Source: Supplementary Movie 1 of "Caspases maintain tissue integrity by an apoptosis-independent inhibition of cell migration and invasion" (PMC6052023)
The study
The authors irradiate Drosophila larvae with reduced or absent effector caspase activity and study the behaviour of the epithelial cells of their imaginal discs.

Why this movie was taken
Most of the study uses fixed discs; here a living one is followed. It is a wing disc from a drice-/- larva (null for the effector caspase Drice), irradiated with 50 Gy, dissected 33 h after irradiation and cultured for 14 h, with confocal imaging during the last 12 h. Green is Venus from the CPV reporter, driven by sal-Gal4 in the pouch area of the disc. Venus marks cells expressing the reporter; it is not itself a readout of caspase activity. Single panel, no printed clock. Methods: 34 sections of 3 µm per stack, 18 min per stack, 10 min interval, 25 cycles. The file has more distinct frames than 25, and its first and last usable frames look nearly alike, so how frames map to time is unsure. Scale bar 50 µm.

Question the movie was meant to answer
What do the Venus-labelled cells in and around the pouch area do over time, in position and shape?

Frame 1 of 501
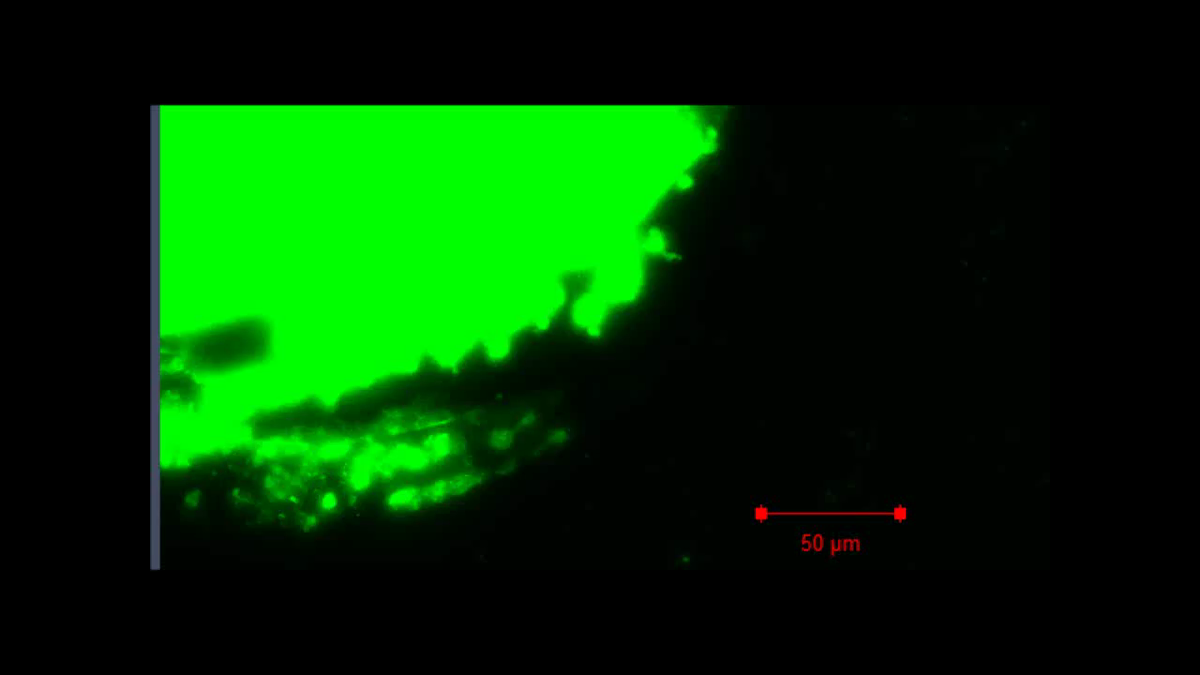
The wing disc is a folded epithelial sac whose pouch, a tightly packed columnar sheet, will form the wing blade. Its cells normally hold their places through apical junctions and basal contact with matrix. Ionizing radiation breaks their DNA and, in wild-type discs, p53 induces pro-apoptotic genes such as hid and reaper, the initiator caspase Dronc activates Drice and Dcp-1, and dying cells fragment and leave the sheet. Without Drice, this execution step is weakened though not necessarily abolished, so the movie asks what cells that received lethal-level damage do instead.

More than a day after irradiation, the sal-Gal4 domain still holds a large, continuous mass of Venus-expressing tissue, too saturated to resolve its cells. Its margin is scalloped, with rounded lobes and small buds that could be cells bulging or detaching, or simply an irregular expression border. Across a dark gap lie patchy labelled bodies, some cell-sized and others small puncta. They may be cells that have left the pouch, debris, or a folded part of the expression domain; one frame cannot separate these. Unlabelled neighbours are invisible, so the dark space need not be empty. Venus shows which cells express the reporter, not which have active caspases.

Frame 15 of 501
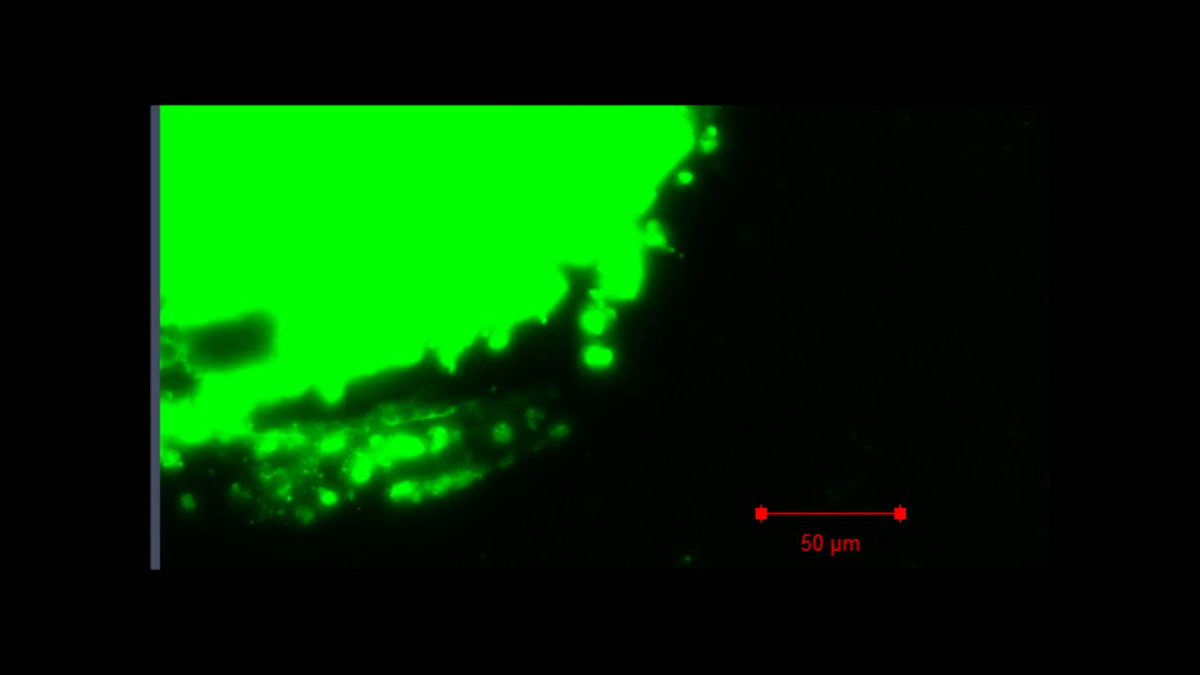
Labelled cells are leaving the edge of the pouch domain. Beside the notch, a blunt lobe first stretches outward into a narrow, lumpy extension. It then resolves into two rounded bodies, each about 10 µm across, and the outer one now sits clear of the inner one, about 10 µm beyond the lobe's original tip. This supports reading at least some of the earlier buds as detaching cells rather than an irregular expression border. Farther round the margin, small buds also now stand apart from the main mass, but for a different reason: they hardly move, while the labelled edge behind them draws back by a few micrometres.

Stretching followed by rounding suggests that adhesion to neighbours gives way while actomyosin cortical tension draws the freed cells in. Their size and smooth outlines fit intact cells or pairs better than small apoptotic fragments, but viability is not shown. Active crawling, expulsion by tissue tension and entry from another focal depth all remain possible.

Across the gap, a faint cell's slender extension becomes a separate, changing body. Its neighbours shift together by about 2–3 µm toward the pouch, opposite to the escaping pair, so shared movement does not explain the escape.

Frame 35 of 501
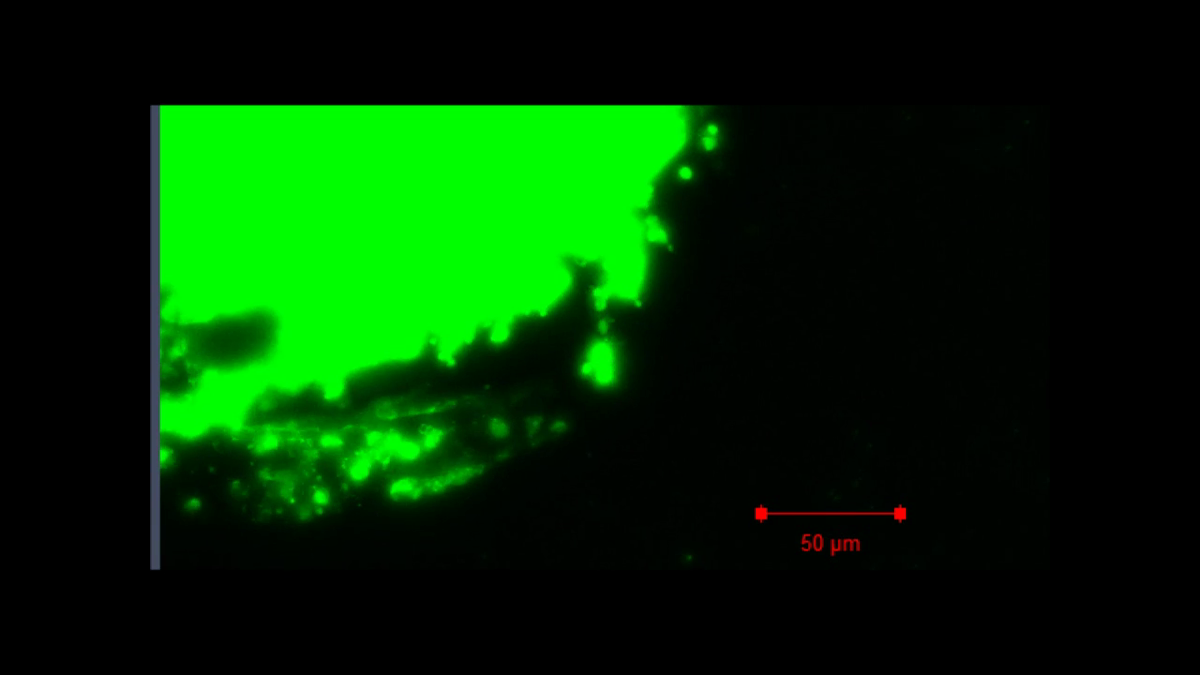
The detached group keeps moving away from the pouch and gathers into a cluster. The inner body travels about 10 µm outward and reaches the outer one, which meanwhile resolves into a larger and a smaller body. The larger ones then become a single compact mass with the small body at its side, and the mass's leading edge ends about 7 µm farther out. So the earlier gap between the two bodies was temporary. The cells have probably clumped through residual adhesion, since saturated Venus hides any boundary and fusion cannot be inferred.

Behind them, a beaded strand lies between the cluster and the notch. It could be a stretched tail or retraction fibre breaking up, shed blebs, or smaller cells following. Progressive outward displacement with a trailing strand fits migration, but also tissue pushing or being pulled; no clear leading protrusion settles it.

Most other marginal buds hold position. Across the gap, one faint cell changes outline without travelling, so this movement is local, not a shift of the whole disc.

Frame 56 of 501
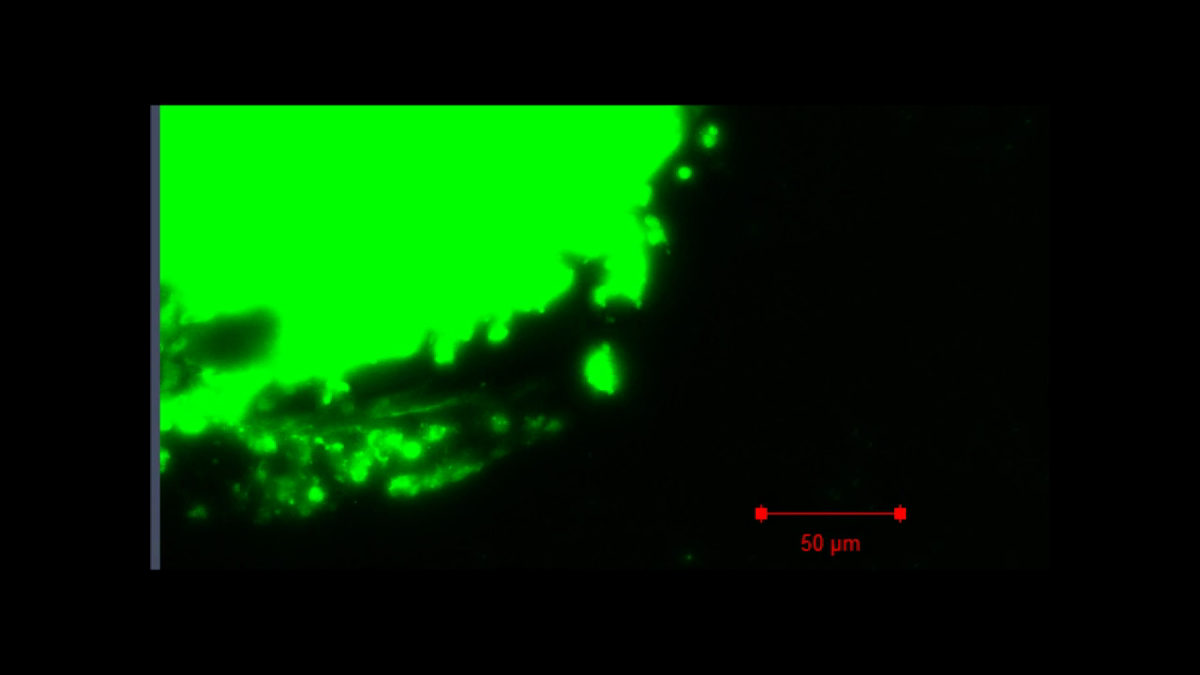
The cluster loses its last visible link to the pouch and becomes a free-standing group. The beaded strand behind it disappears in one abrupt step early in the interval, leaving a few dim specks. This favours a stretched tether or shed blebs over following cells. At the pouch end, the edge rounds into a blunt lobe, as expected if part of the strand recoils into it.

Once free, the cluster advances only about 3 µm, so the earlier outward movement has slowed sharply. Its small side body is gradually absorbed into the outline, leaving one compact mass about 18 µm long. Cortical tension and residual adhesion probably drive this compaction. The slowing fits release from a push or pull at the pouch edge, but a migrating group could also pause.

At the margin, one spiky bud thickens into a blunt lobe without detaching. Across the gap, two faint cells become dimmer and more granular, which could mean fragmentation, vesicle accumulation or a slight focus change.

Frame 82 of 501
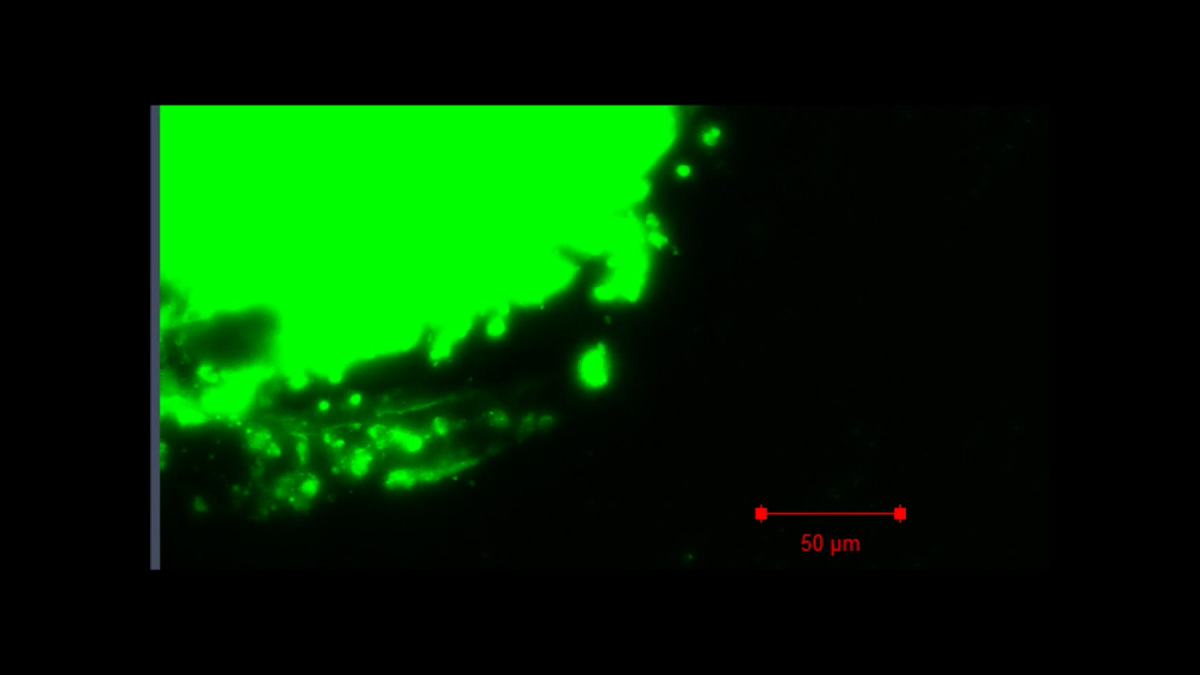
The pouch margin sheds labelled material at a second site, so detachment is not confined to the notch. A forked bud facing the patchy bodies gives up one prong first and then the other. Each rounds into a separate body about 4 µm across, lying 5–8 µm from the edge. Separation is quick and then movement nearly stops: the first body stays put and the second drifts only about 2 µm. That pattern fits loss of attachment followed by cortical rounding better than sustained crawling. These bodies are much smaller than those shed earlier, so they could be small rounded cells, blebs or apoptotic fragments; weakened execution in drice mutants does not exclude the last.

The large free cluster shortens to about 16 µm, which may be continued compaction, although Venus also fades in other free bodies and this trims visible outlines. It shifts about 3 µm, mostly along the gap, but bodies across the gap shift by similar amounts, so this is probably shared tissue movement. The cluster shows no clear migration of its own here.

A tight group of faint puncta appears outside the disc and, one step later, lies about 70 µm on, beside the outer face of the patchy bodies. Arriving from outside, it was not shed by the nearby margin; it could be floating debris or cargo in an unlabelled motile cell.

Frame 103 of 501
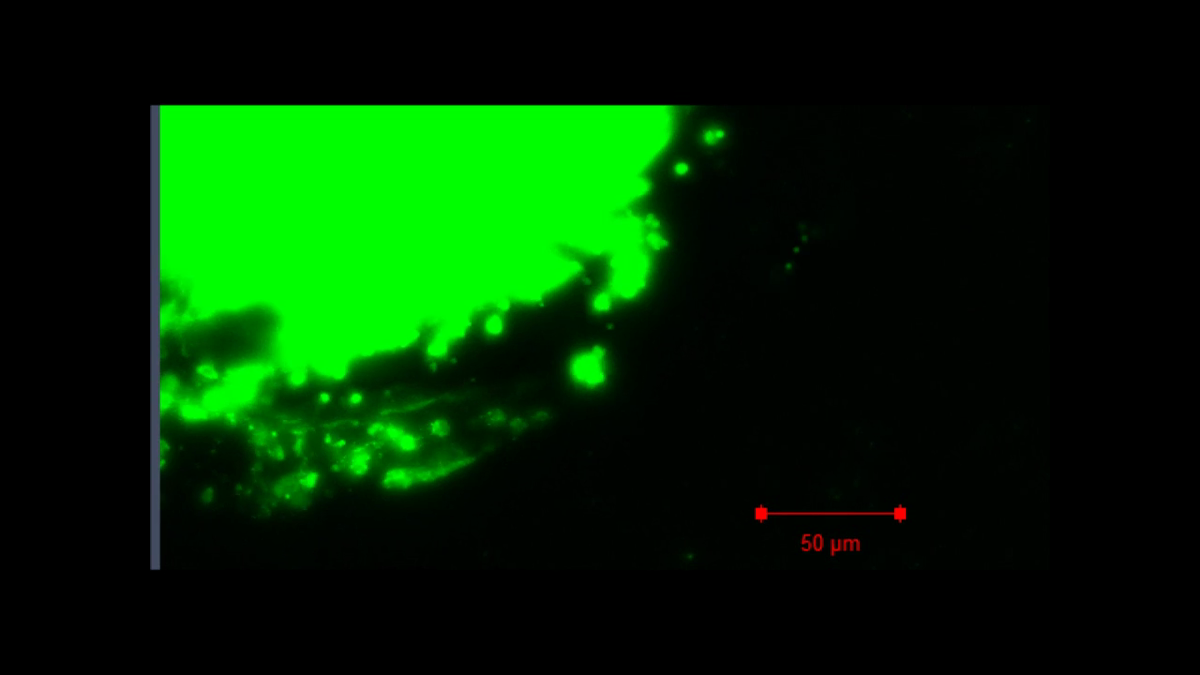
The pouch edge is releasing another rounded body at the notch, close to where the large cluster came from, so this stretch of margin keeps losing cells. The foot of the blunt lobe first bulges, then pinches into a sphere about 6–7 µm across that now sits at the lobe's tip, with at most a narrow link. Its size fits a small rounded cell better than a bleb. Farther along the margin toward the second shedding site, one bud narrows at its base into a ball about 6 µm across without travelling. Beside it, the lobe that thickened earlier becomes ragged and leaves small, dim specks at its tip, probably blebs or fragments.

The free cluster barely travels, but it shortens, broadens and becomes knobby. The knob faces the pouch, opposite the place where the side body was absorbed, so it is probably not that body re-emerging; bleb-like cortical activity or cells rearranging would explain it.

The group of faint puncta creeps along the outer face of the patchy bodies, then heads away past the free cluster in steps of about 65 µm. Its three or four spots stay within about 8–15 µm of one another. Loose fragments would be expected to scatter, so cargo inside a motile unlabelled cell such as a haemocyte is plausible, although one piece of debris carried by flow would also fit.

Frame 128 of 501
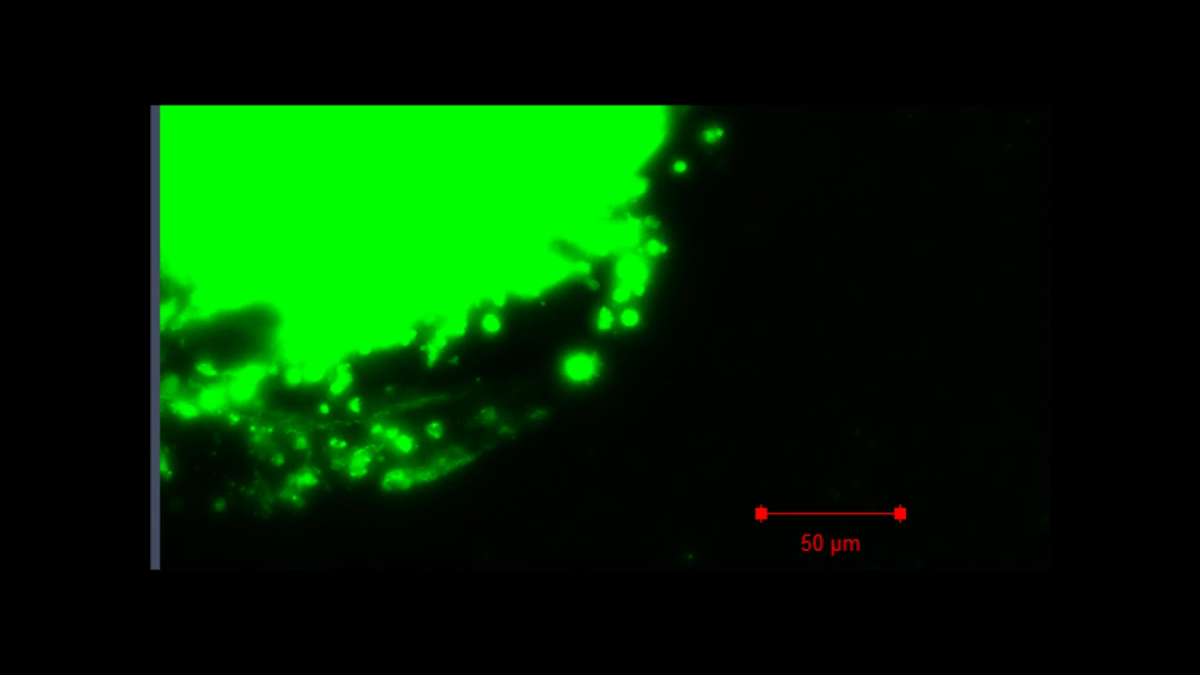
The blunt lobe at the notch is breaking up into separate cells. The first rounded body moves slowly outward by about 6 µm and loses any visible link to the lobe. Then a second body, smooth and about 6–7 µm across, appears beside it, just beyond the place where the lobe had ended in a point; the lobe's end is now blunter and shorter, so the body has probably pinched off it. The remaining lobe rounds up and constricts, with two new bulges at its tip, which fits progressive loss of adhesion and cortical contraction. Meanwhile, the first body becomes notched and lumpy, so it may be blebbing or starting to fragment; its survival is uncertain.

The ball midway along the margin also comes free. It stays almost in place while the labelled edge draws back from it, so not every separation involves outward travel.

The free cluster rounds up and its side knob subsides, as expected if the knob was dynamic cortex or a rearranging cell. It slides about 3–4 µm along the gap, more than nearby margin bodies do, but shows no leading protrusion.

At the second shedding site, a new bud emerges quickly, while two small bodies ahead of it move 2–4 µm outward, perhaps pushed.

The puncta travel about 70 µm farther, still as one group, and leave view, consistent with a carrier cell or a single drifting piece.

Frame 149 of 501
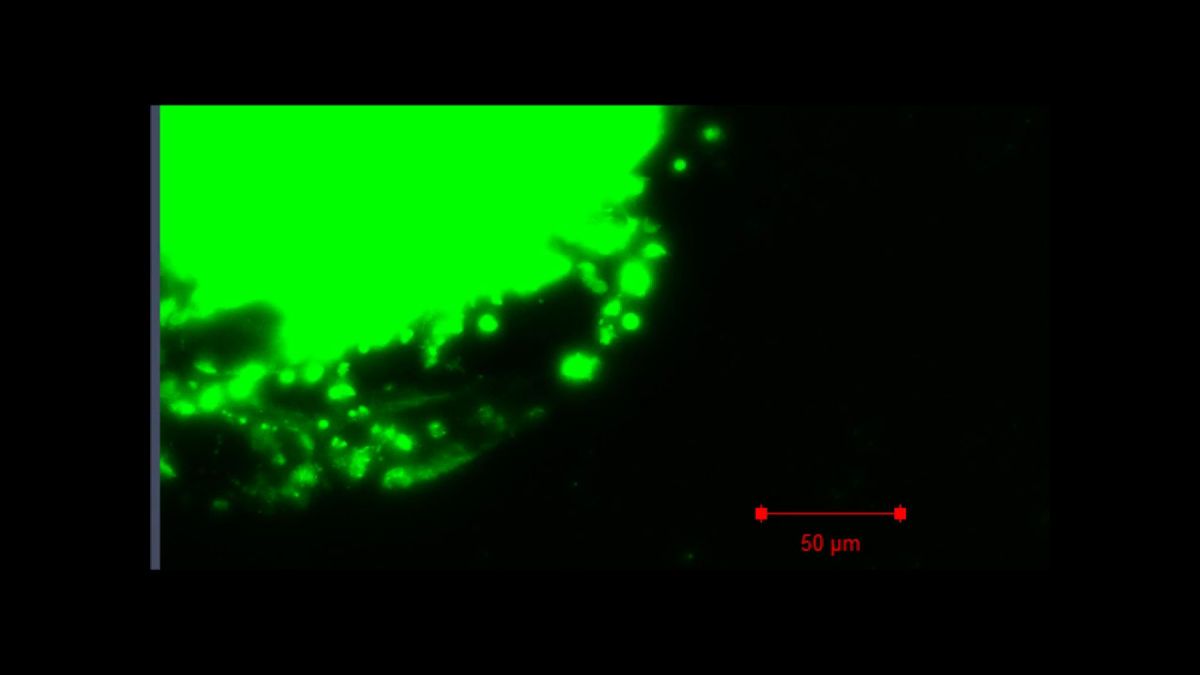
Cells freed at the notch now take different paths: one breaks down while its neighbour stays intact. The body that had become lumpy first turns into a rosette of blebs, then into a loose string of small pieces, strengthening the case for fragmentation. The pieces remain bright, so Venus has not simply leaked out, which fits apoptotic-like disassembly better than lysis. Residual Dcp-1 activity could drive this without Drice, but damage in culture is also possible. The smooth body about 10 µm away keeps its round outline.

The lobe meanwhile releases another cell-sized body: its foot stretches, then pinches free and settles beside the fragments. The remaining lobe rounds up. Across the notch, a marginal bud extends and separates into a short chain, and near the patchy bodies several rounded bodies become distinct from the edge late and abruptly. Loss of adhesion is therefore widespread along this margin.

The free cluster hardly travels but lengthens and regains a corner, so its rounding was reversible.

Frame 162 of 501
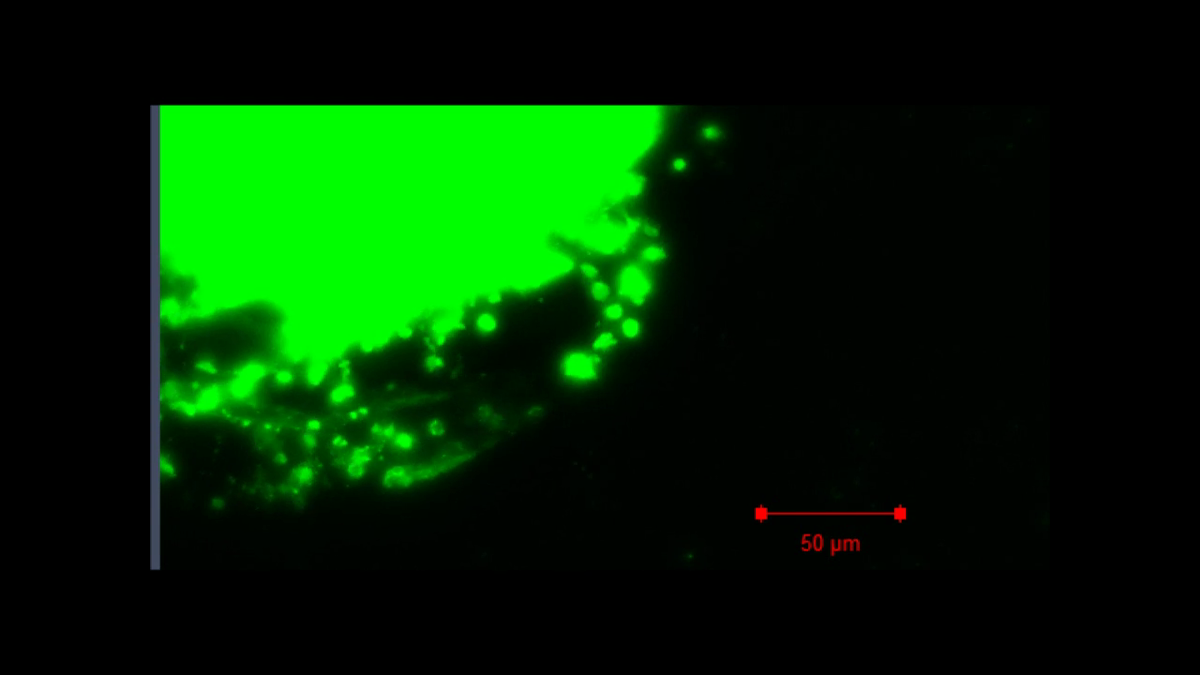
Cells shed around the notch are separating further and rounding up, as expected when residual contacts fail and cortical tension takes over. The short chain splits into two bodies: the outer, about 6 µm across, becomes round and shifts about 2 µm outward. The cell-sized body shed by the lobe goes from angular to nearly spherical, while the neighbouring smooth body stays intact and moves about 2 µm. The lobe also pushes out a new bulge at its free end.

The string of small pieces gathers into a compact, lumpy mass that moves about 3 µm toward the free cluster, leaving a few specks behind. Complete fragmentation is therefore less certain than I suggested: the pieces may be sticking together, or a blebbing cell may have drawn itself in. The free cluster stays put but becomes more angular, with a knob facing this mass.

At the ragged lobe between the midway ball and the second shedding site, the tip separates as a lumpy body about 5–6 µm across among dim specks. This lobe had been leaving specks for hours before it let go, so it comes apart piecemeal rather than in one clean release.

Shapes change in steps between unchanged frames, so earlier "abrupt" events may reflect sparse sampling rather than speed.

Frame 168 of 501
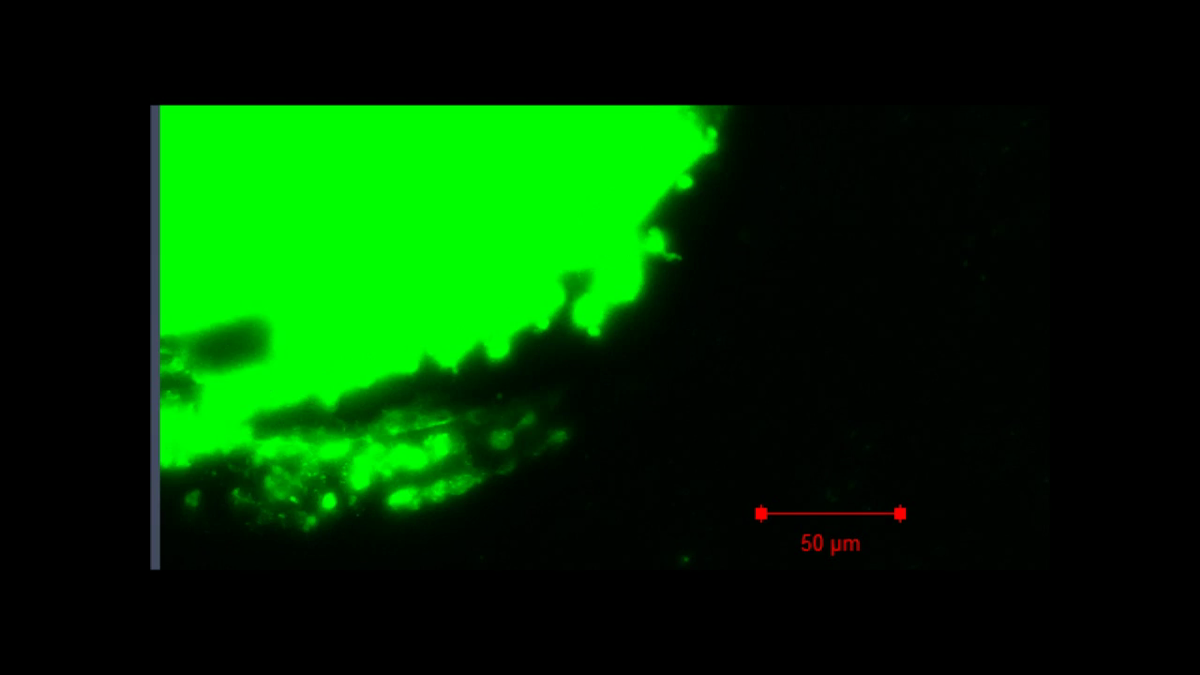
No cell behaviour explains this interval: nothing changes at first, then in one step every freed cell around the notch is gone, the free cluster included, and the pouch is again a continuous mass with a lobe and small bud at the notch. Cells could not re-enter and restore the epithelium that way. The movie has restarted, since this frame reproduces the opening one. The pass that has just ended holds exactly 25 different images, matching the 25 cycles, so each step is about 28 min and "abrupt" and "quick" in my notes mean only within half an hour.

Comparing the end with this start shows the net change over roughly 12 h. The labelled margin breaks into separate bodies and recedes by about 11–16 µm along the side facing the patchy bodies, leaving some bodies near its original edge. The patchy bodies mostly shift 7–10 µm the same way while debris on the dish stays still, so much of this is shared contraction or tilting of the tissue, and fading Venus probably trims the saturated edge further. I therefore gave too much weight to outward movement. The patchy bodies do not disperse: most keep their spacing within a few micrometres, and they look more separate because the haze of Venus between them dims.

